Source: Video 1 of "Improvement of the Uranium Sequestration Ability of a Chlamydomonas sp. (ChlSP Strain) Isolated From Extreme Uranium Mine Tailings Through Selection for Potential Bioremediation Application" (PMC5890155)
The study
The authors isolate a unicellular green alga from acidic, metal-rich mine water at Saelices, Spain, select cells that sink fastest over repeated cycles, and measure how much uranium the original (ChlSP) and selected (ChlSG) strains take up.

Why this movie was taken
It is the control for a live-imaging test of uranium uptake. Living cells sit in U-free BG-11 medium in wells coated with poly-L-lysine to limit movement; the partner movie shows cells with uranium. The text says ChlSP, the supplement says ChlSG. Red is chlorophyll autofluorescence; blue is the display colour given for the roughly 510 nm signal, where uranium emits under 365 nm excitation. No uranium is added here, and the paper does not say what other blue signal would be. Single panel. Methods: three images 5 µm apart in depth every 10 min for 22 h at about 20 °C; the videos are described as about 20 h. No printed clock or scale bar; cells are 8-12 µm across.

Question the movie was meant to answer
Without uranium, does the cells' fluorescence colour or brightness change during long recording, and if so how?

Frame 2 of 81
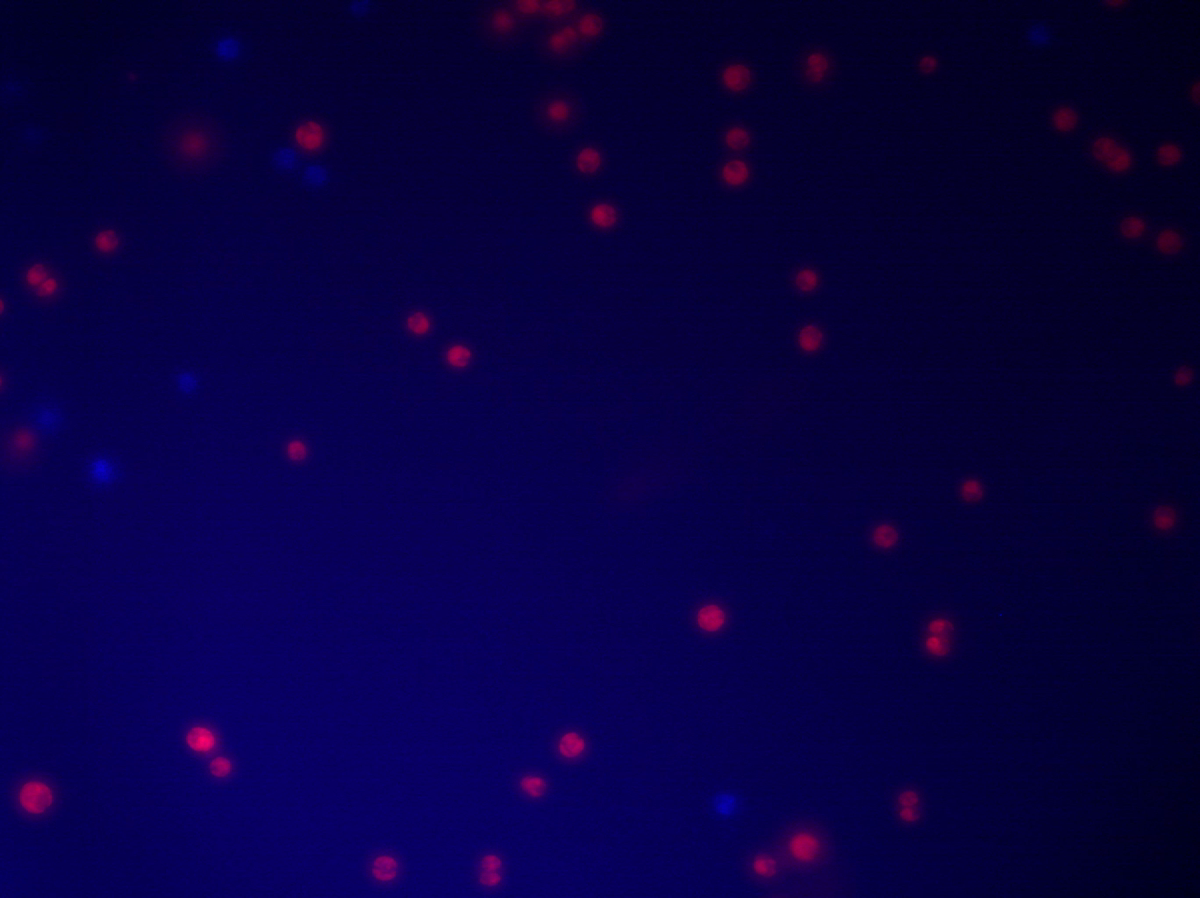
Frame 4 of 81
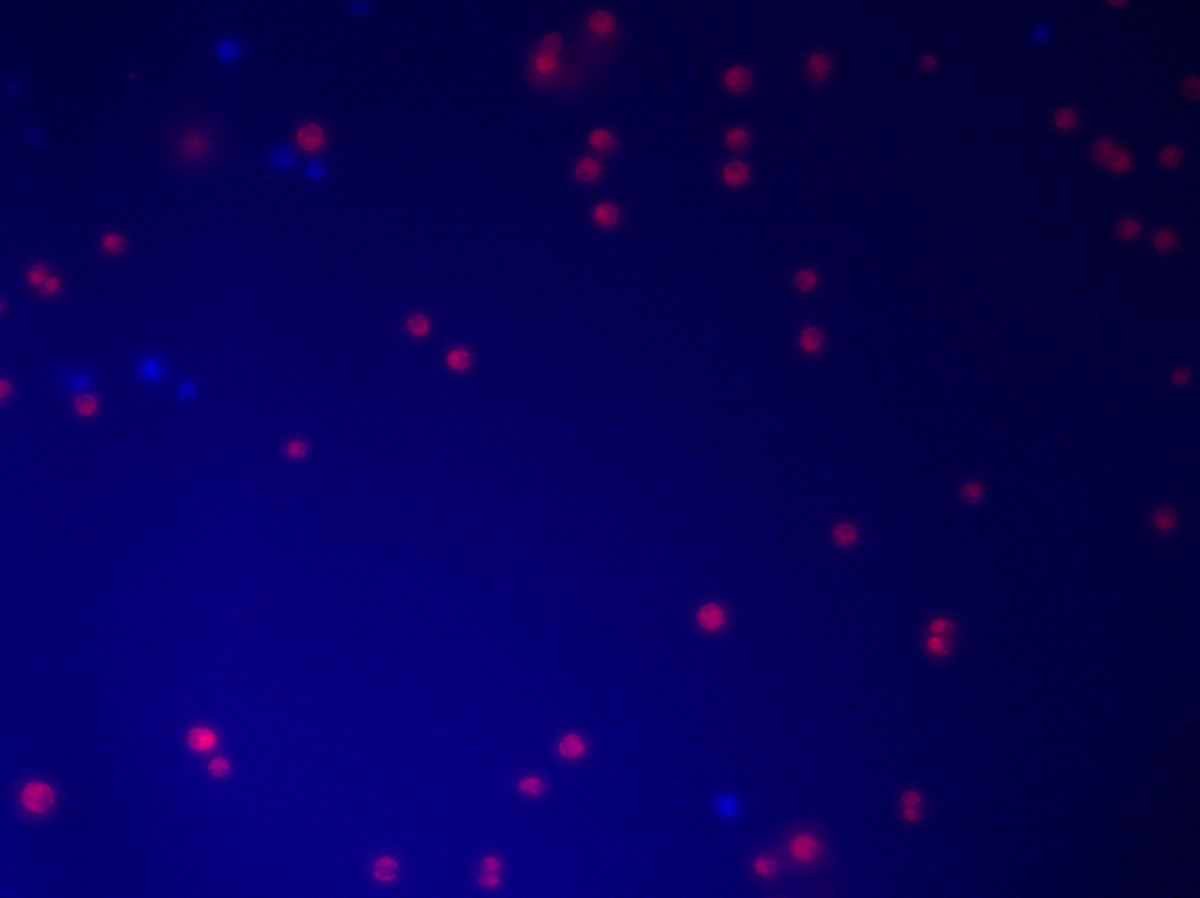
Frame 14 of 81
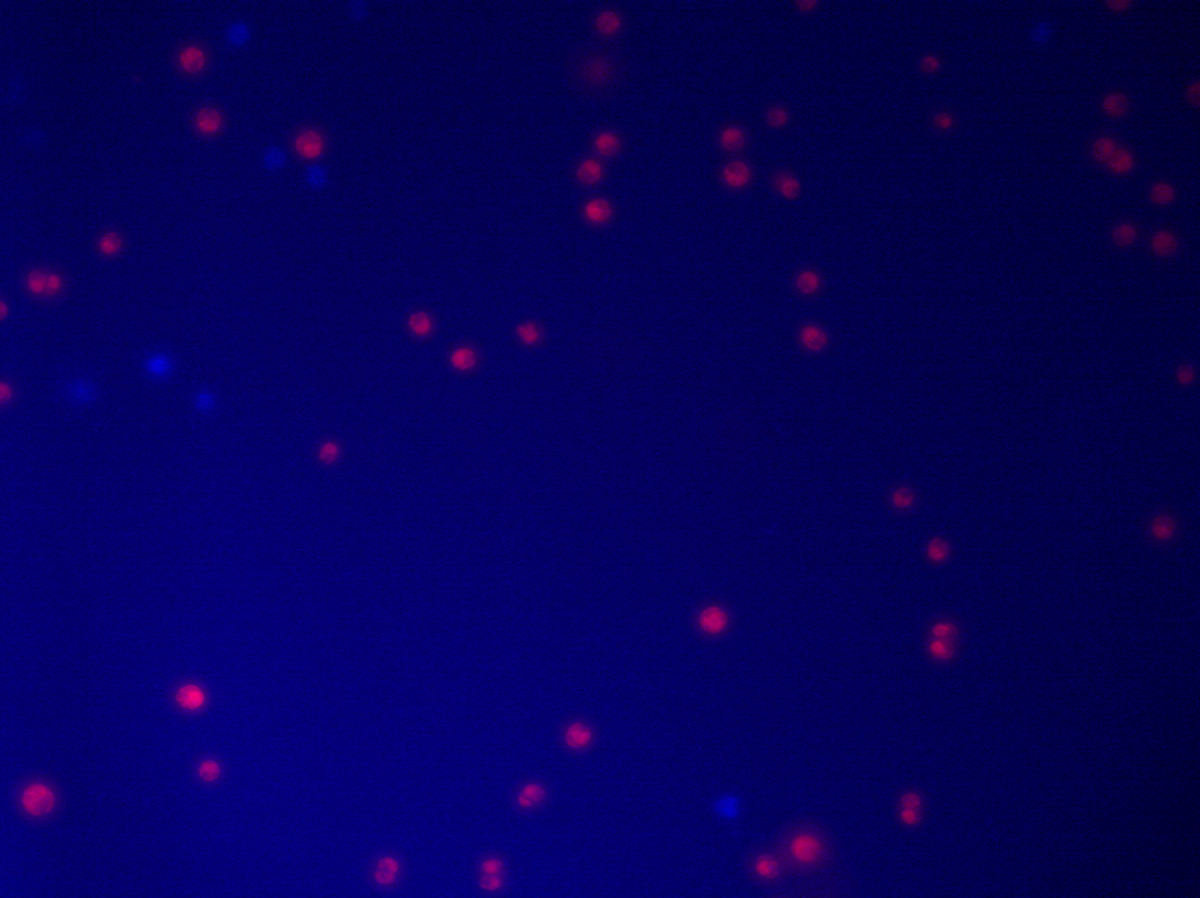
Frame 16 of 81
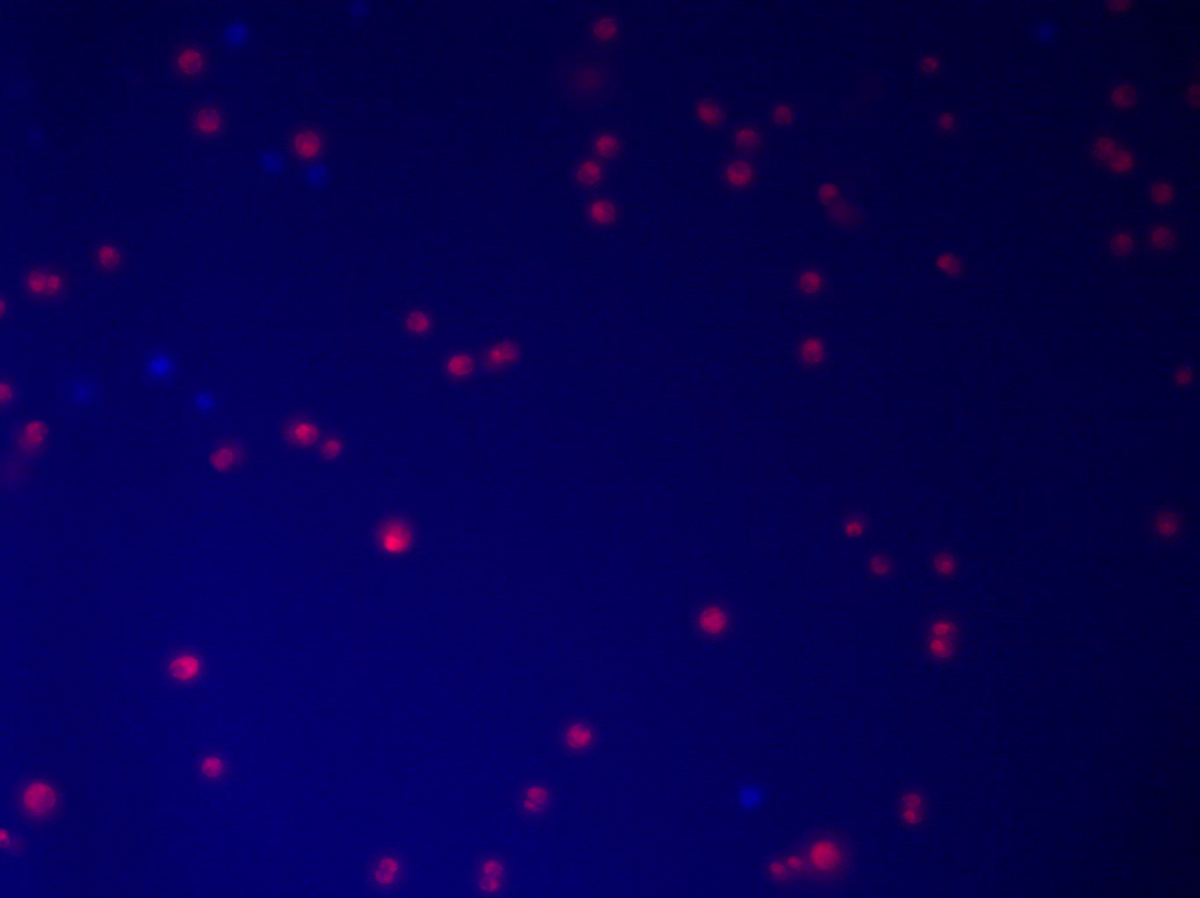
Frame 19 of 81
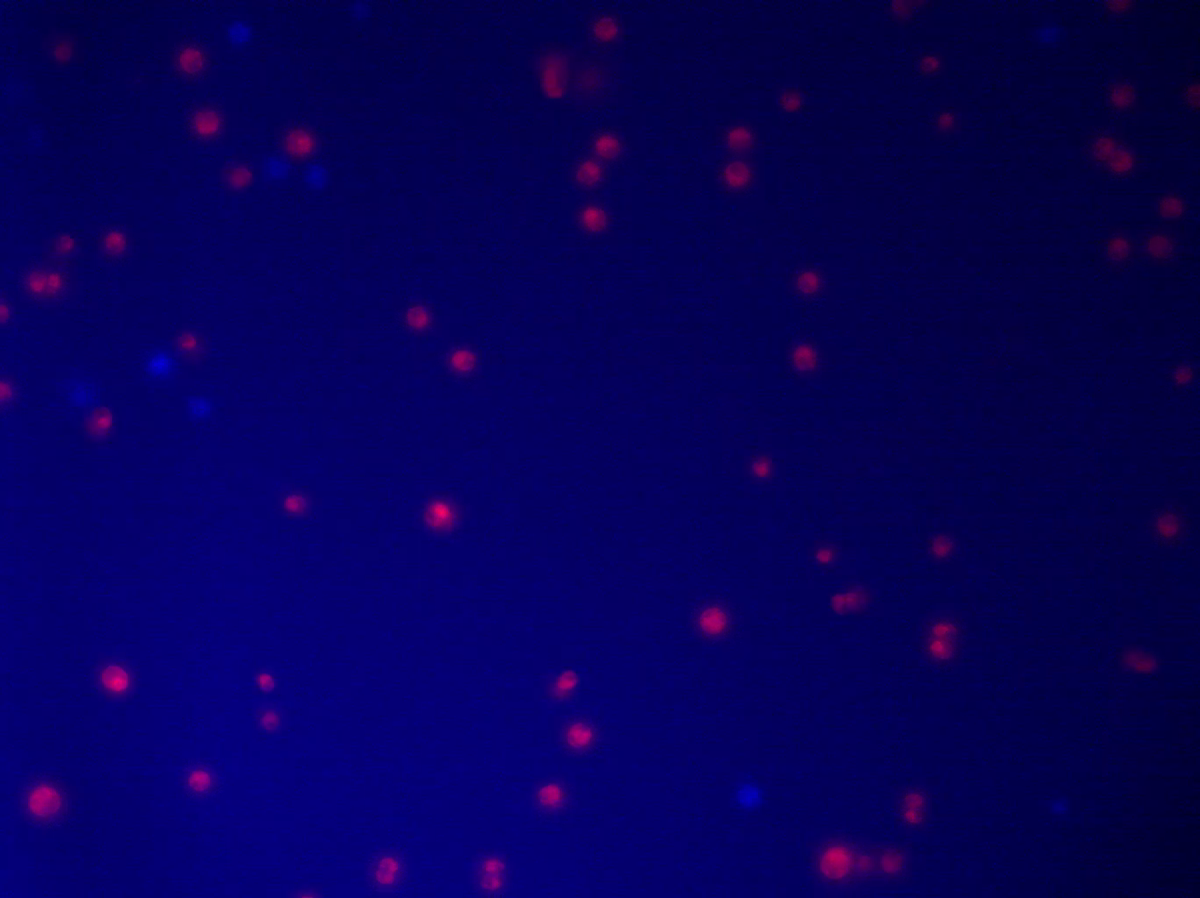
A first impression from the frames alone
Motility, more than 510 nm emission, separates the U-free and uranium wells. Seen here: pigmented cells reshuffle strongly at each new time point and leave smeared or curved tracks. Per the summary measurement, about half keep their place here against about 98% in the uranium movie. Inference: uranium could immobilise cells by flagellar loss, paralysis, adhesion or matrix secretion, which would be an earlier or stronger readout than cell-associated 510 nm signal. With one well per condition, coating, density, culture age or strain (ChlSP or ChlSG) could also explain it.

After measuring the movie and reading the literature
Algae stop moving in the uranium test well
In the one recording with uranium medium, green algal cells that arrive early mostly stay put and almost nothing moves afterwards, while in the one uranium-free recording cells become increasingly mobile, but acid, other metals, the medium change or differences between the two wells could explain this as well as uranium.

This Chlamydomonas swims with two flagella. Wells were coated with poly-L-lysine to hold cells still for colour measurement. The first reader saw that the uranium-free well did not hold still and the uranium partner did. In this one pair of movies the pixels confirm it. After removing repeated frames, on average 50% of cell positions are refilled in the next control image and 98% with uranium; chance gives 5-6%. Drift is too small to explain this.

The time course narrows the claim. The wells start alike. The control keeps 81% over its first seven intervals, then falls to 38% in mid-movie, with curved swimming streaks from frame 20. Uranium-well arrivals run 11, 6, 4, 4, 2, 1 and then almost none. Away from the image edge, the first interval even has more arrivals in uranium (10 vs 4). What differs is what follows: 20 of 28 early uranium arrivals are still matched twelve images later, against 6 of 57 in the control, and cells that stay jitter less with time in uranium (15% to 4% above 3 px) but not in the control (29% to 42%). So one well settles as the other mobilises. The control's near-tripling in detections is not evidence of growth, as swimmers may be drawn several times in merged images.

Blue does rise in uranium-movie cells: indistinguishable from control over images 1-11, mostly separated from image 13, though a second measure was flat. Movement is therefore the earlier and cleaner separator in these compressed display files.

The cause is untested. Methods say cells were moved just before filming from BG-11 to mine-water medium near pH 3.3 with zinc, copper and arsenic besides uranium; the supplement says BG-11 with 25 mg/L uranium. Acid sheds Chlamydomonas flagella, and other metals slow Euglena within minutes. But acclimated cells of this lineage swim in mine-water medium, so any medium effect would be an acute one. Uneven coating or culture state in single wells is not excluded, and flagella are not visible.

The source plots fluorescence only, and I found no motility comparison in the parts read. I judge the contrast real and apparently unreported, plausibly a new case of known stress-induced motility loss; uranium-specific arrest is unproven. The decisive test is replicate wells with acid alone, uranium at matched pH, and mine-water metals without uranium, filmed from the medium change.

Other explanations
1. Well, strain or culture difference unrelated to treatment, about 0.35 as main cause. For: 1 well each; strain naming conflicts; early uranium arrivals that stay may be cells settling after the medium change, onto a better coating. Against: starting counts are alike (49 vs 45), and control held cells at first (0.81). Not excluded.
2. A rise in the control contributes, about 0.6 (may act with either cause). For: retention falls 0.81->0.38 and detections go 49->141->91; the strain is phototactic and forms 8-16 zoospores, so release or attraction to imaging light is possible. Against as the only cause: residents in uranium become quieter over time, 15% to 4% jittering.
3. Repeated drawing of moving cells in merged depth and colour images inflates control counts. For: newcomers neighbour one another within 30 px above random in most images (often 0.2-0.45 vs 0.1-0.2), though in some they do not (e.g. 0 vs 0.09). Real clusters would also give this. It cannot make uranium cells static.
4. Death or photodamage, about 0.15, could overlap with the treatment explanation. For: median red in uranium falls 85->56; Fig 4B red falls strongly. Against: arrivals cease by about frame 14 with red still 67-69. No vitality result was found in passages read.
5. Drift, duplicates, threshold or chance: below 0.03.

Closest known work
Nearest opened: PMC9687118, Euglena agilis motility falls within 10 min of seven metals (As, Cd, Cu, Hg, Mn, Pb, Zn). Same kind of readout; no uranium, different flagellate, no surface, and its Zn motility EC50 of 171 mg/L is far above Saelices Zn. What is left as new: a single-pair case of arrest in a uranium-mine Chlamydomonas placed in uranium-containing medium.
PMC5068960 (opened): acid deflagellation buffer at pH 4.5 in C. reinhardtii; predicts the arrest without uranium. PMC6912462 (opened): cadmium or low pH gives palmelloids or aggregates; no uranium motility in passages read. PMC9562223 (opened): uranium changes C. reinhardtii chlorophyll fluorescence; no motility result in keyword passages. PMC12581144 (opened): uranium on Ulothrix; no motility result in keyword passages. PMC5890155 (source, opened): same movies, colour only. PMC7358129 (abstract only): capsaicin immobilises and deflagellates C. reinhardtii. Lavoie 2014 and Herlory 2013 (uranium in C. reinhardtii) seen only as citations, not opened.

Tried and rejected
Drift, duplicate frames, threshold and radius and chance matching do not explain the contrast. Edge effects: removing edges weakened the early contrast, and in the first interval reversed arrivals, so I dropped any claim of immobility from the first image. Growth as the reason for the control rise: not accepted, since moving cells may be drawn more than once. Automatic blur counts: rejected, as they rose in late uranium frames, probably from dim fixed cells. Per-interval significance tests are serial within one well and are not used as evidence of a treatment effect. First version of the analysis gave no output. Time is undated; spacing near 30 min is only inferred from 18-20 h.

